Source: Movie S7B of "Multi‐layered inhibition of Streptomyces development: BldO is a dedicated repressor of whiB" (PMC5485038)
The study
The authors examine regulators of development in the filamentous bacterium Streptomyces venezuelae, which grows as branching hyphae and can form spores in liquid medium. They film strains with altered regulatory genes growing from spores.

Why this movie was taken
To test constitutive expression of whiA, a developmental transcription factor gene, from the ermE* promoter in the wild-type background. The strain carries FtsZ-YPet (yellow), a fusion to the cell division protein FtsZ, which forms rings at division sites, both vegetative cross-walls and sporulation septa. Single panel, YFP channel only, widefield, 100x objective, 350 ms exposure; DNB medium flowing through a microfluidic plate at 30°C. Images every hour for the first 8 h, then every 20 min. The clock at bottom left (hours:minutes) counts from the first image; usable frames run from 05:00 to 20:00. No scale bar is shown.

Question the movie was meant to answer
When, where and in what pattern does FtsZ-YPet appear as this strain grows and develops?

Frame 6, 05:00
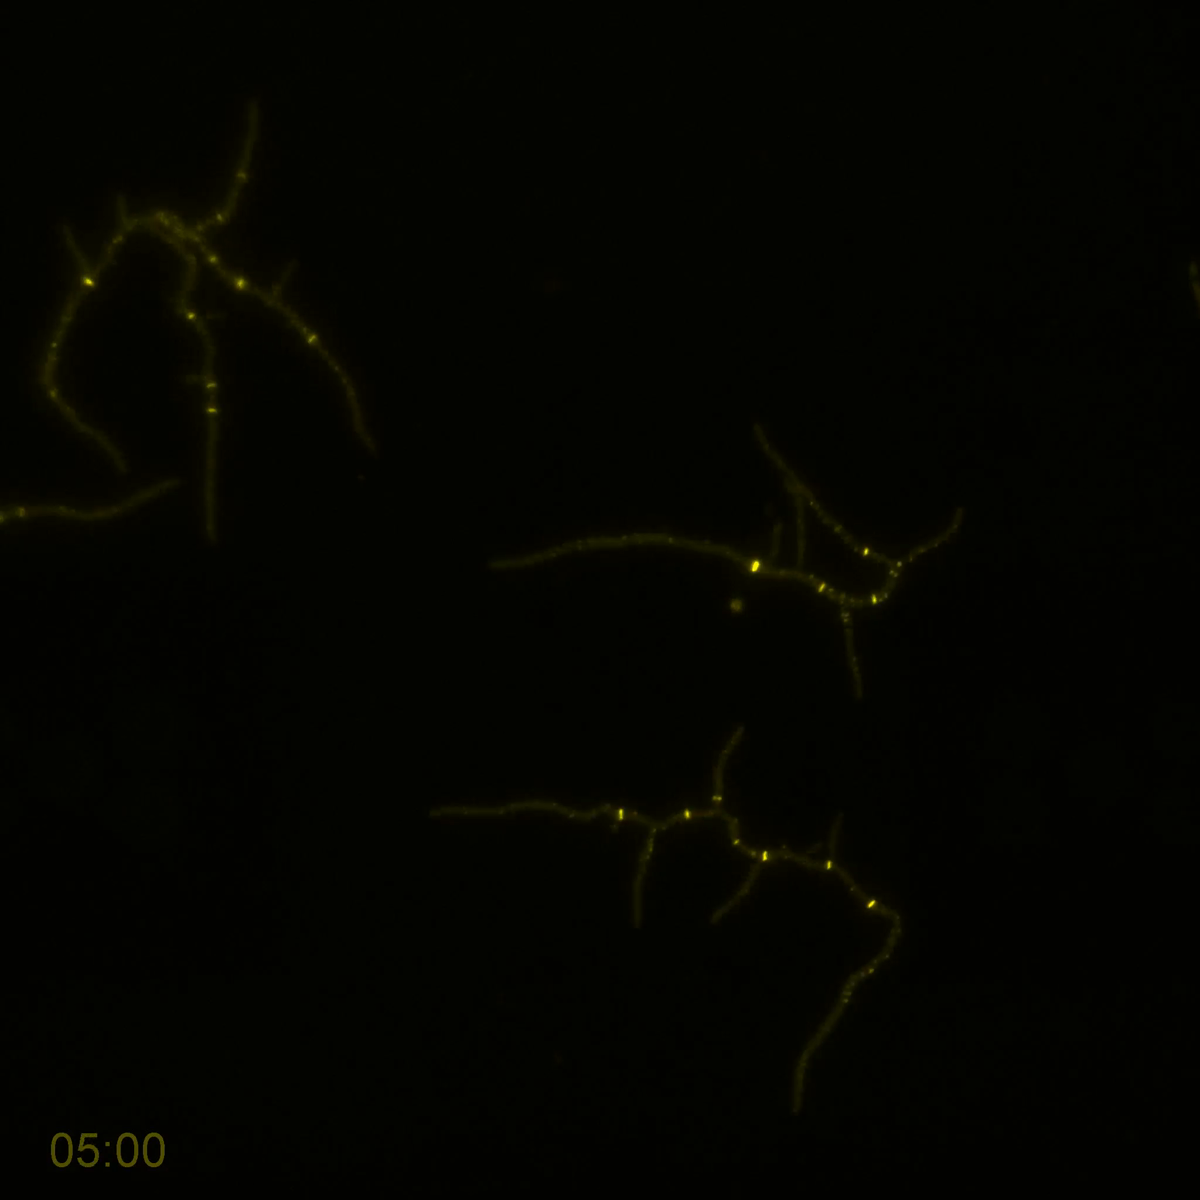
Each young mycelium here is a branching filament that most likely grew from a single spore. Streptomyces hyphae extend at their tips, where DivIVA directs new wall synthesis, and they branch laterally. FtsZ is not needed for this growth. In vegetative hyphae it builds only occasional rings, and these lay down cross-walls that divide the filament into long, connected, multigenomic compartments. In sporulation FtsZ is strongly upregulated, and ladders of closely spaced rings cut a hypha into spores. WhiA, acting with WhiB, normally helps trigger that switch, partly by activating ftsZ. Here whiA is driven from ermE* on top of the native gene, which tests whether supplying WhiA constitutively changes when or where ladders form, or whether another factor remains limiting.

At 05:00 the mycelia look vegetative. FtsZ-YPet is low and diffuse, with a few bright transverse bars, probably cross-wall rings, spaced irregularly along the older trunks and often near branch points. Fainter puncta between them may be short-lived or immature FtsZ assemblies. The distal stretches behind the tips and most young side branches lack bright bars, as expected for newly extended hypha. No hypha carries a ladder, so constitutive whiA has not triggered sporulation septation by this stage.

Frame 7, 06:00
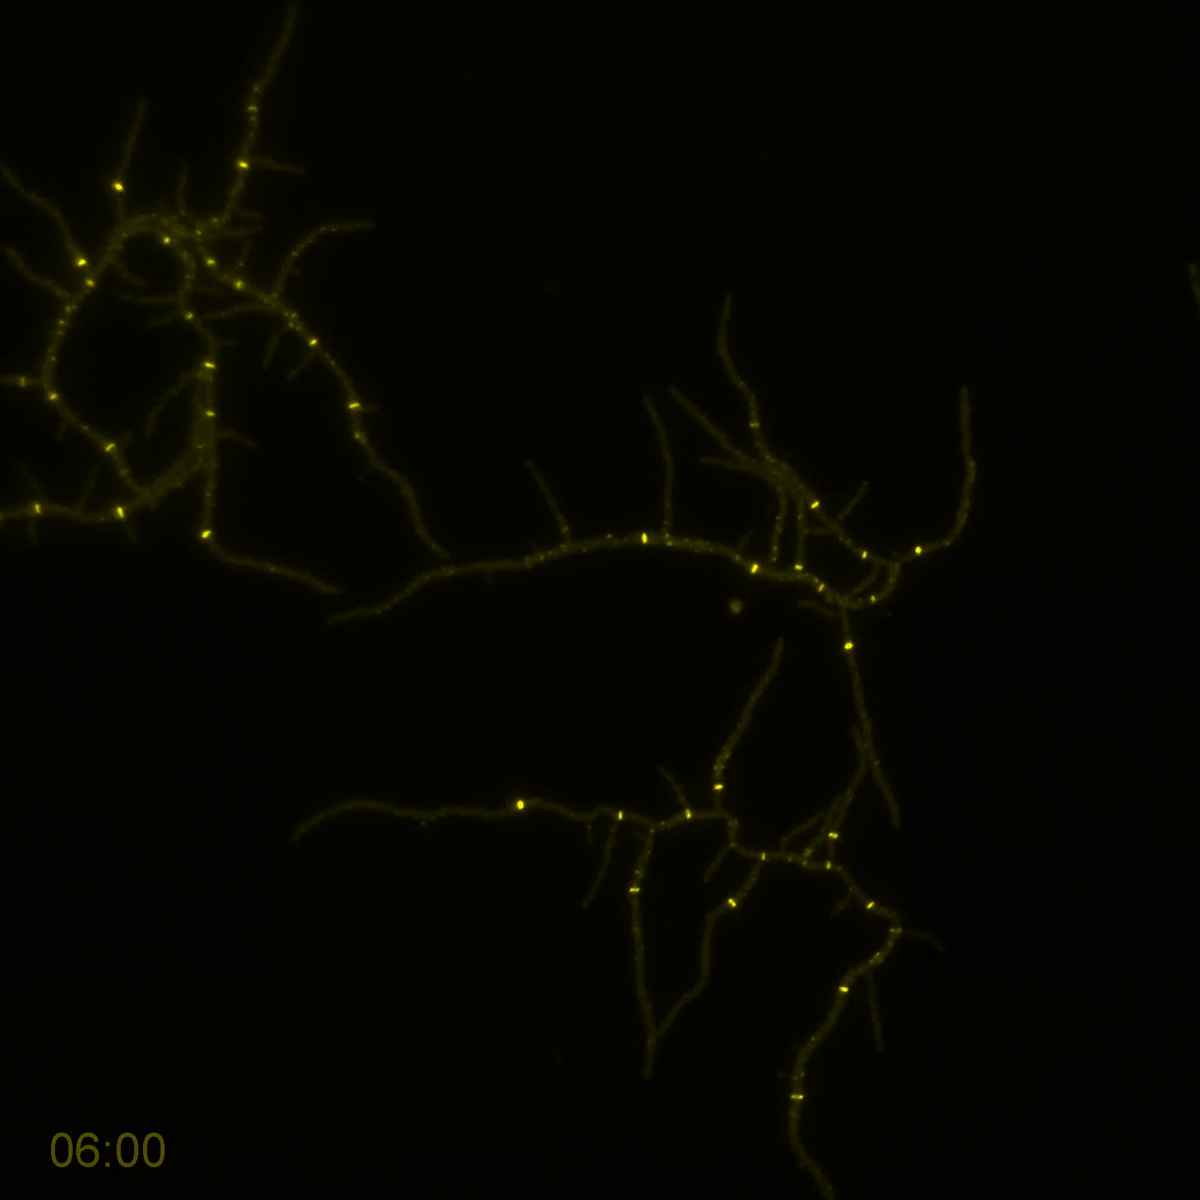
The mycelia are in fast vegetative growth: hyphal tips have advanced a long way in an hour and many lateral branches have emerged from older hypha. The five bars along the trunk of the lowest mycelium keep their positions and spacing while its ends extend, as expected if new wall is added only at tips. Their persistence suggests FtsZ stays at these cross-wall sites for an hour or more, or is replenished there, without visible separation of the filament.

FtsZ-YPet has also assembled single new bars in stretches that were bare and near the tip an hour ago, including one roughly where a tip then lay. Several lengthening branches now carry a bar too, often near the base. Cross-wall formation thus follows the tips at a distance, leaving the newest hypha undivided. Diffuse FtsZ-YPet has not risen markedly and no ladder has formed, so constitutive whiA has still not caused early sporulation septation.

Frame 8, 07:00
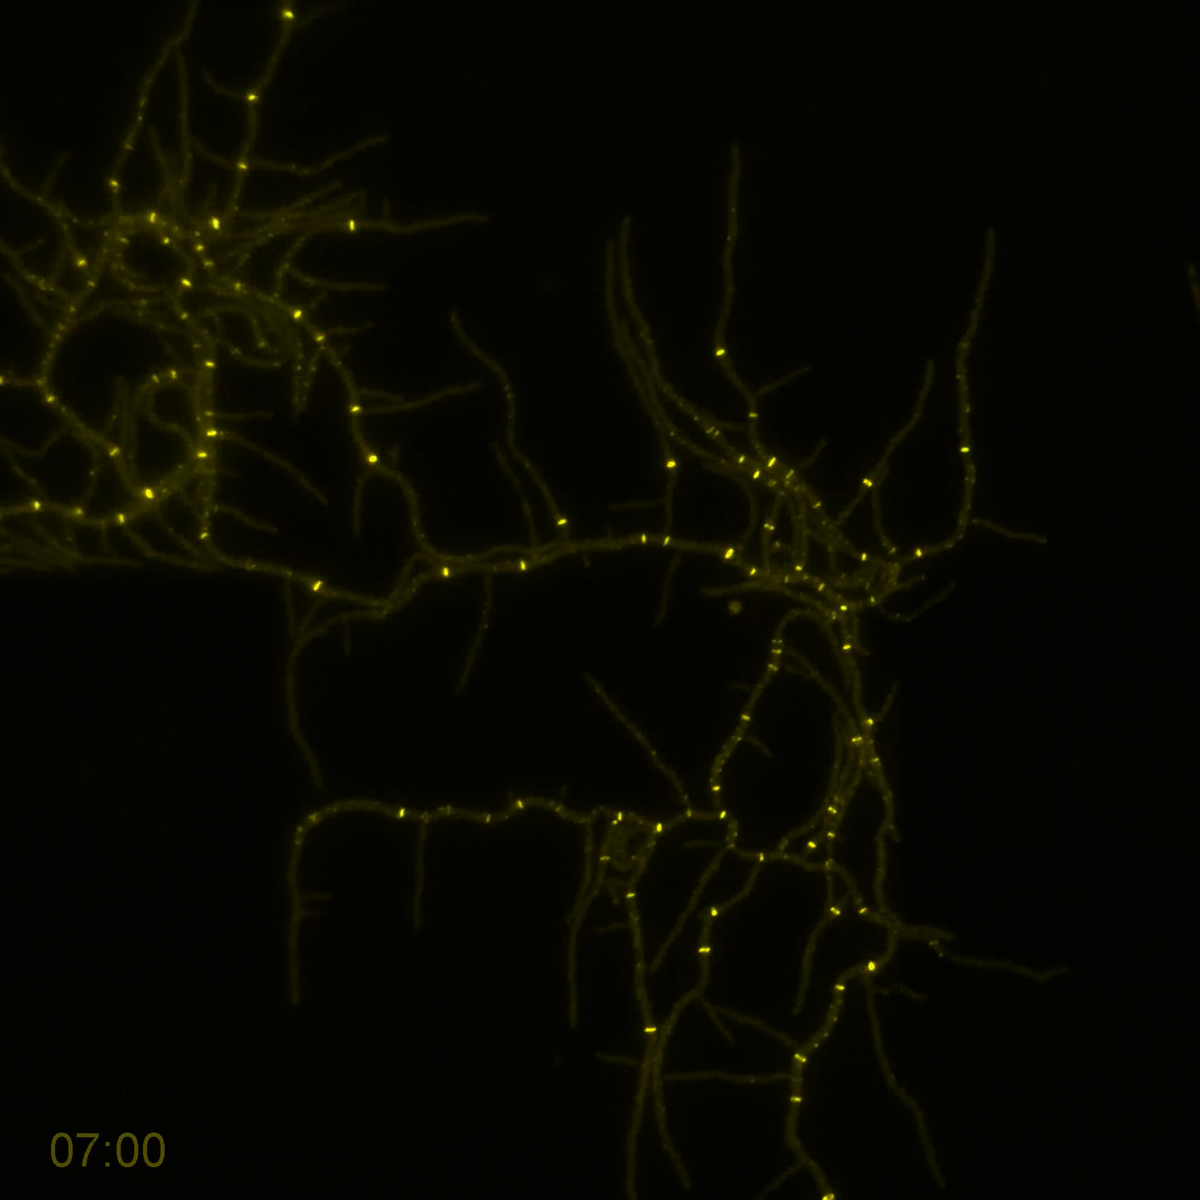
The network is still in vegetative growth, with tips extending and many new branches thickening the mycelia. Two hyphae have bent sharply at the same line, and others crowd along a straight edge, so their tips have probably met a step in the plate and been deflected.

FtsZ-YPet is building cross-wall rings behind the advance. Bright single bars now sit where tips lay an hour ago, but others have appeared between existing bars on older trunks, several near branch bases, so septation also subdivides established hypha and does not simply trail the tips. On the left mycelium, a cluster of puncta has given way to one bright bar, supporting the idea that some puncta are immature assemblies.

Some older bars have dimmed while neighbours are bright. That argues against general bleaching and suggests FtsZ leaves individual sites, probably as cross-walls finish. Diffuse signal has not clearly risen and no ladder has formed, so constitutive whiA has not yet induced sporulation septation.

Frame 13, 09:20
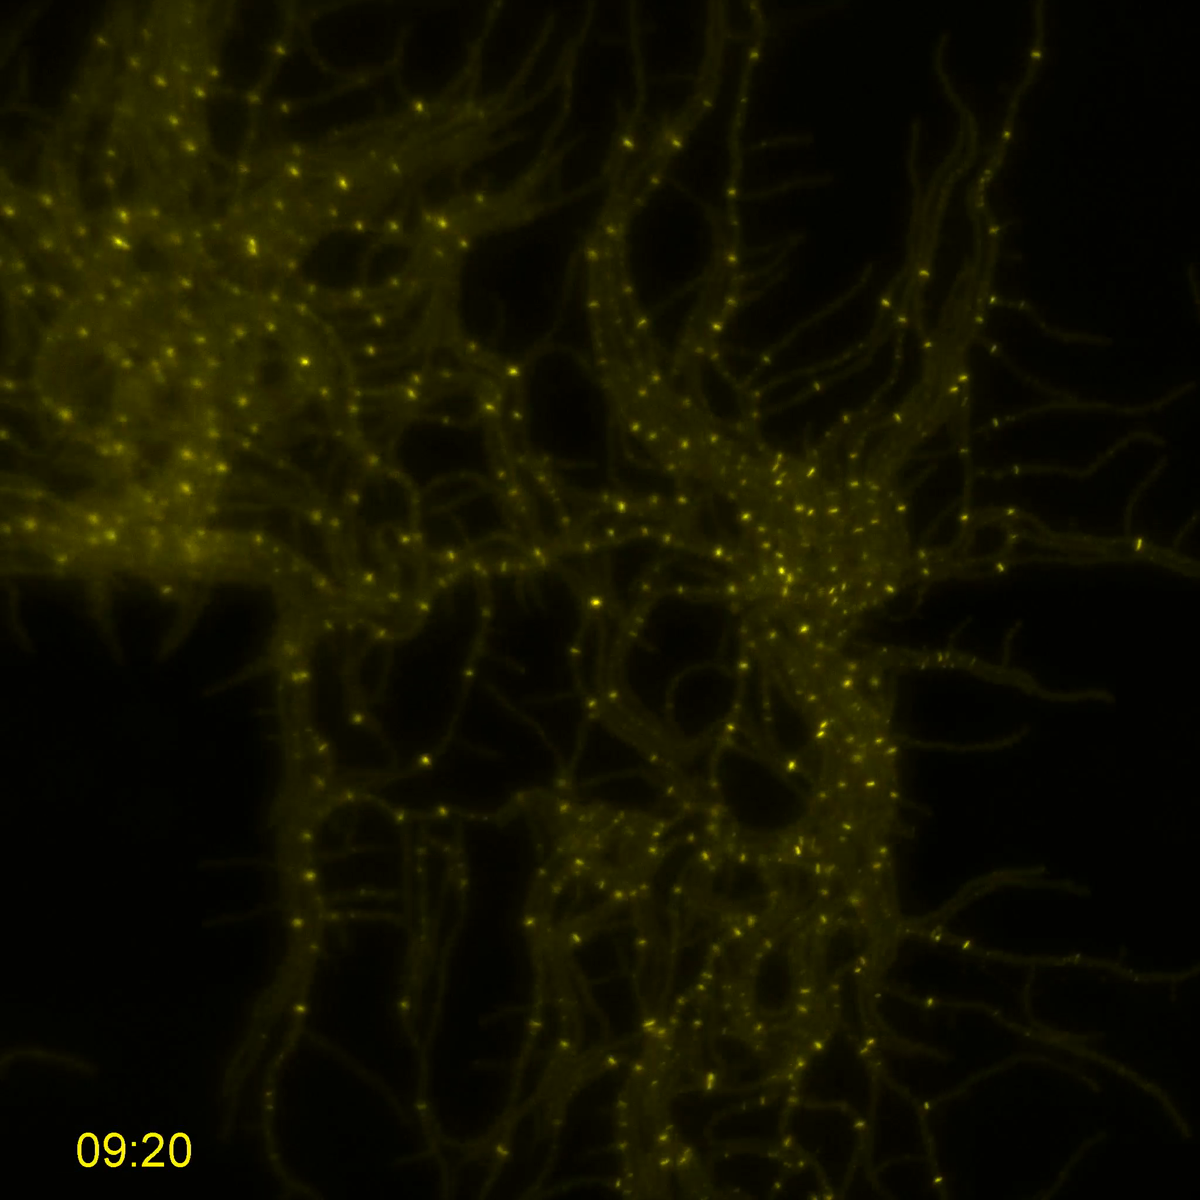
The mycelia are still growing vegetatively, and repeated branching has turned open networks into dense mats. Lateral branches from older hyphae run alongside their parents as thick bundles, and several now project beyond the plate edges that deflected earlier tips.

FtsZ-YPet bars have multiplied with the hyphae. Most remain single and irregularly spaced, while the outermost tips stay largely bare, so cross-wall formation is probably keeping pace with biomass. Neighbouring hyphae carry bars at unrelated positions, suggesting each compartment divides on its own schedule. The diffuse glow rises most where hyphae pile up, and isolated branches stay dim; much of it is probably out-of-focus light, not FtsZ upregulation.

One side branch leaving the right-hand mycelium carries a short run of closely spaced, faint bars. This could be an early ladder or a transient cluster of assemblies, but it is isolated, so constitutive whiA has not driven widespread sporulation septation by 09:20.

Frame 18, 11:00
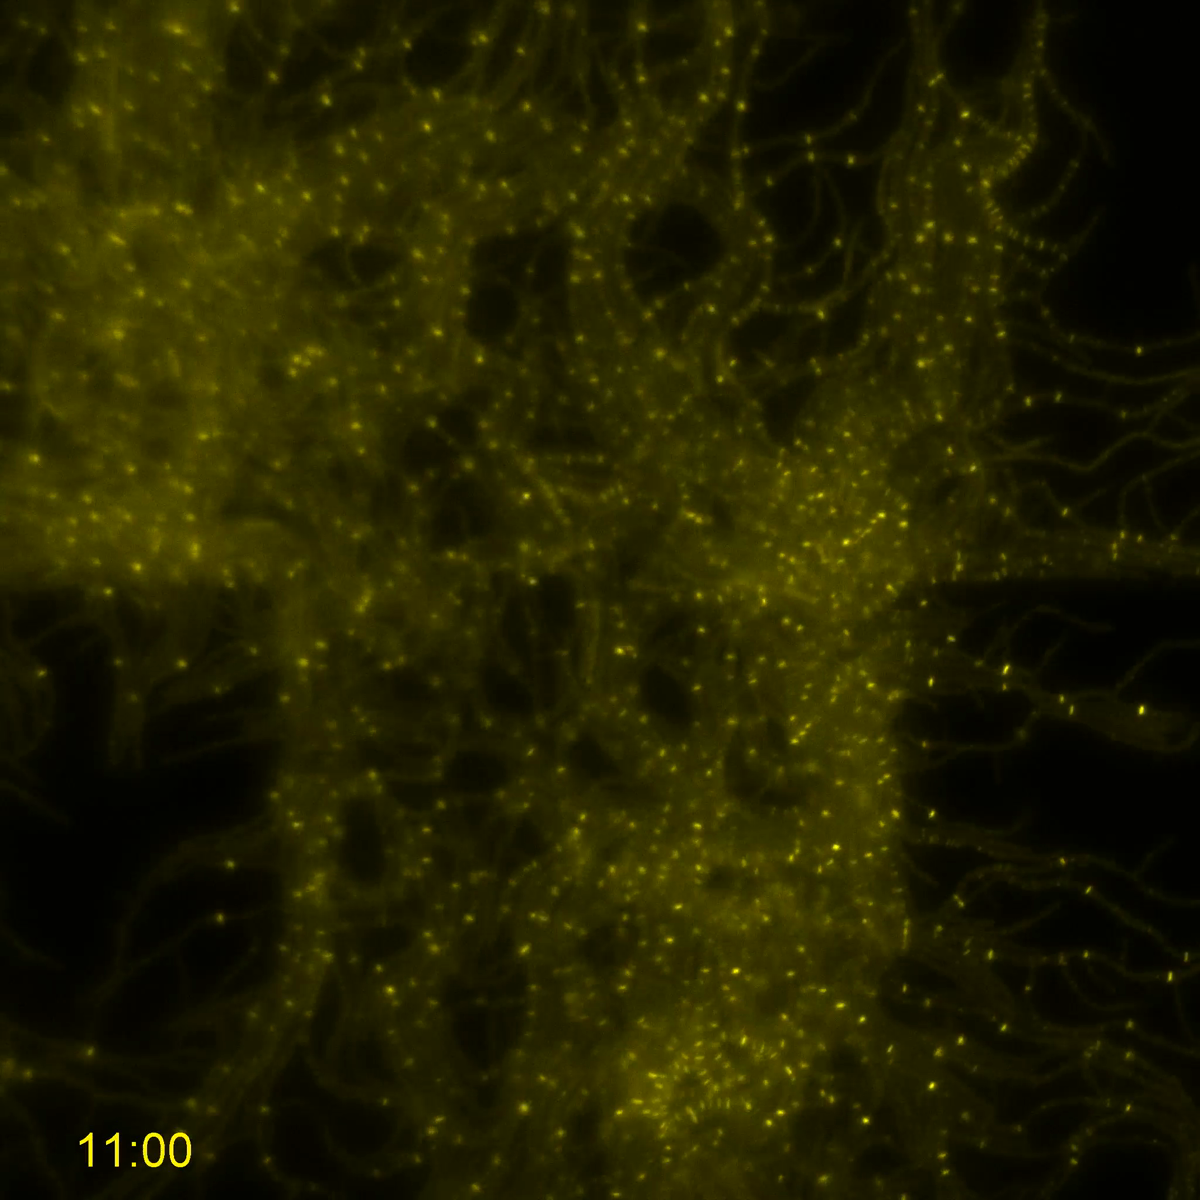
Most of the colony is still vegetative, but the first hyphae have switched to sporulation septation. A curved hypha at the upper right carried only scattered FtsZ-YPet bars at 10:00, a few closely spaced ones at 10:20 and a clear ladder by 10:40, and a short branch beside it followed. It lies along the edge of its bundle, so overlapping hyphae are unlikely to explain the row. Short rows also appeared in the lower-central mat from about 10:00 to 10:20, and a few filaments higher in the mat and one in the crowded right-hand mycelium carry rows at 11:00, though overlap could mimic some of these. Neighbouring filaments keep single, irregular bars, so the switch is local, and WhiA expressed from ermE* has not committed all hyphae together. Probably another input, such as WhiB activity or release of BldD repression, still sets the timing; in other work neither WhiA nor WhiB could promote sporulation without the other [PMC4850268].

The run of faint bars on the right-hand side branch at 09:20 did not mature. It condensed into a bright cluster, and the branch then carried scattered single bars, so it was probably a transient assembly. Branching has filled most gaps, and the thickening mat explains much of the rising diffuse signal, since isolated branches remain dim.

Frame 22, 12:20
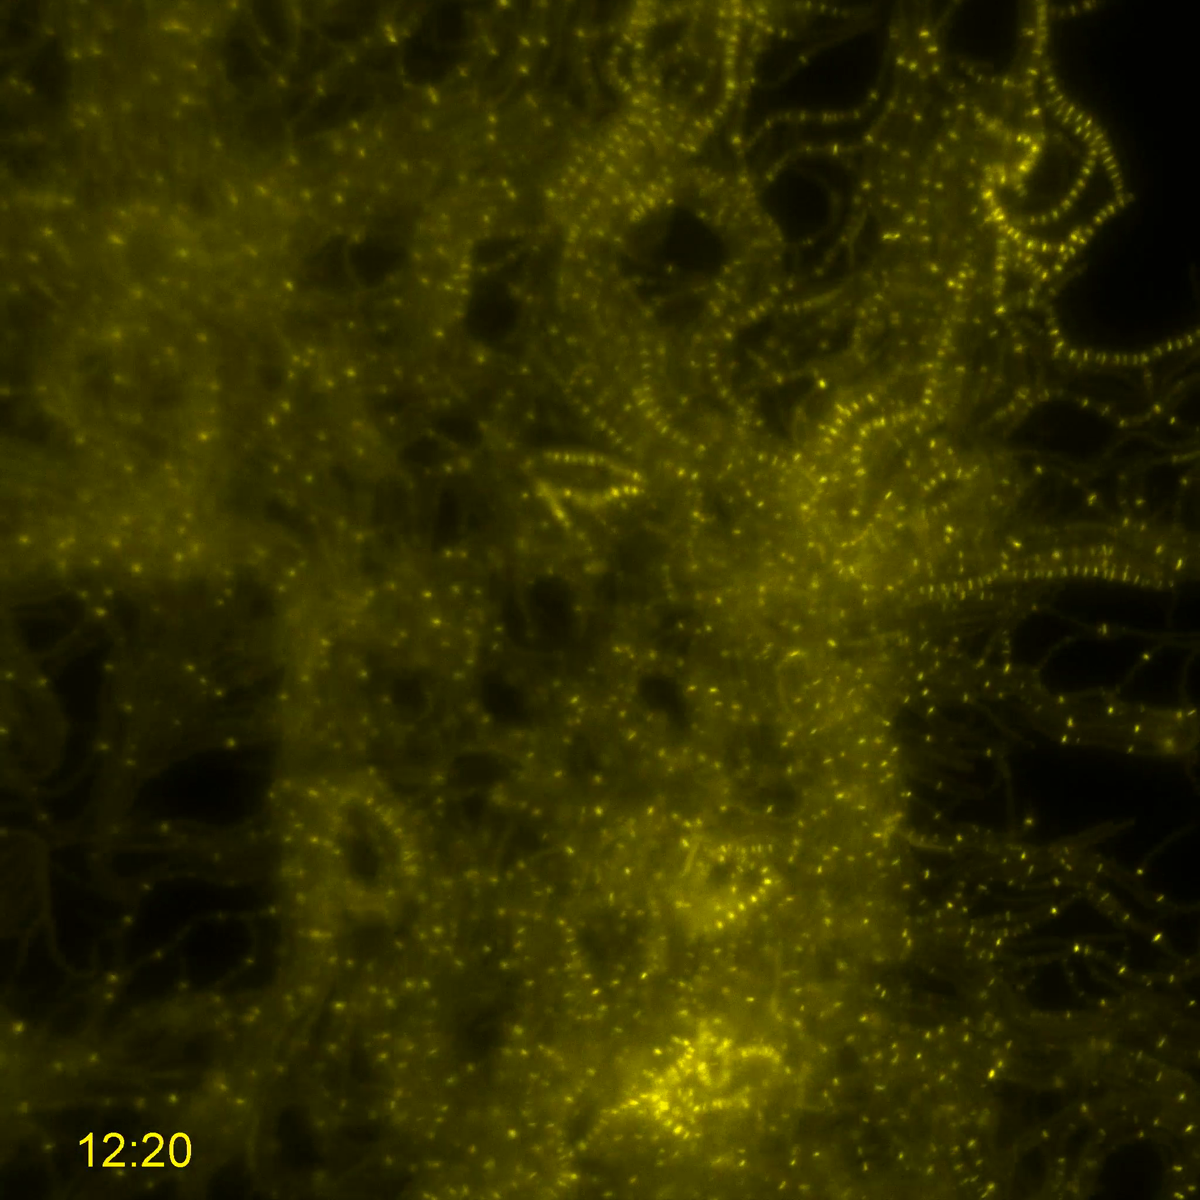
Many hyphae have now switched to sporulation septation, and the rows on the upper-right hyphae and in the central mat have matured into ladders. There FtsZ-YPet filled in along whole stretches over about 40 to 60 minutes, giving closely and evenly spaced bars, and the hyphae between bars brightened too. That suggests new FtsZ production, since simple redistribution into rings would deplete the cytoplasm. The strongest build-up is a knot of crossing ladders in the lower-central mat, where mean FtsZ-YPet signal nearly doubled after 11:00. The looped hyphae at the upper right barely changed outline after 11:40, consistent with growth stopping as ladders mature.

A long hypha beside the right-hand plate edge, with only scattered bars at 11:00, gained an uneven ladder by 11:40 and a regular one by 12:00, many rings appearing almost together along it. Another short row in the right-hand part of the mat faded, so not every cluster commits.

The left mat and most lower-right branches still carry single bars, although one lower-right pair shows the first faint close-set bars. Constitutive whiA therefore leaves the timing local, probably set by another developmental signal.

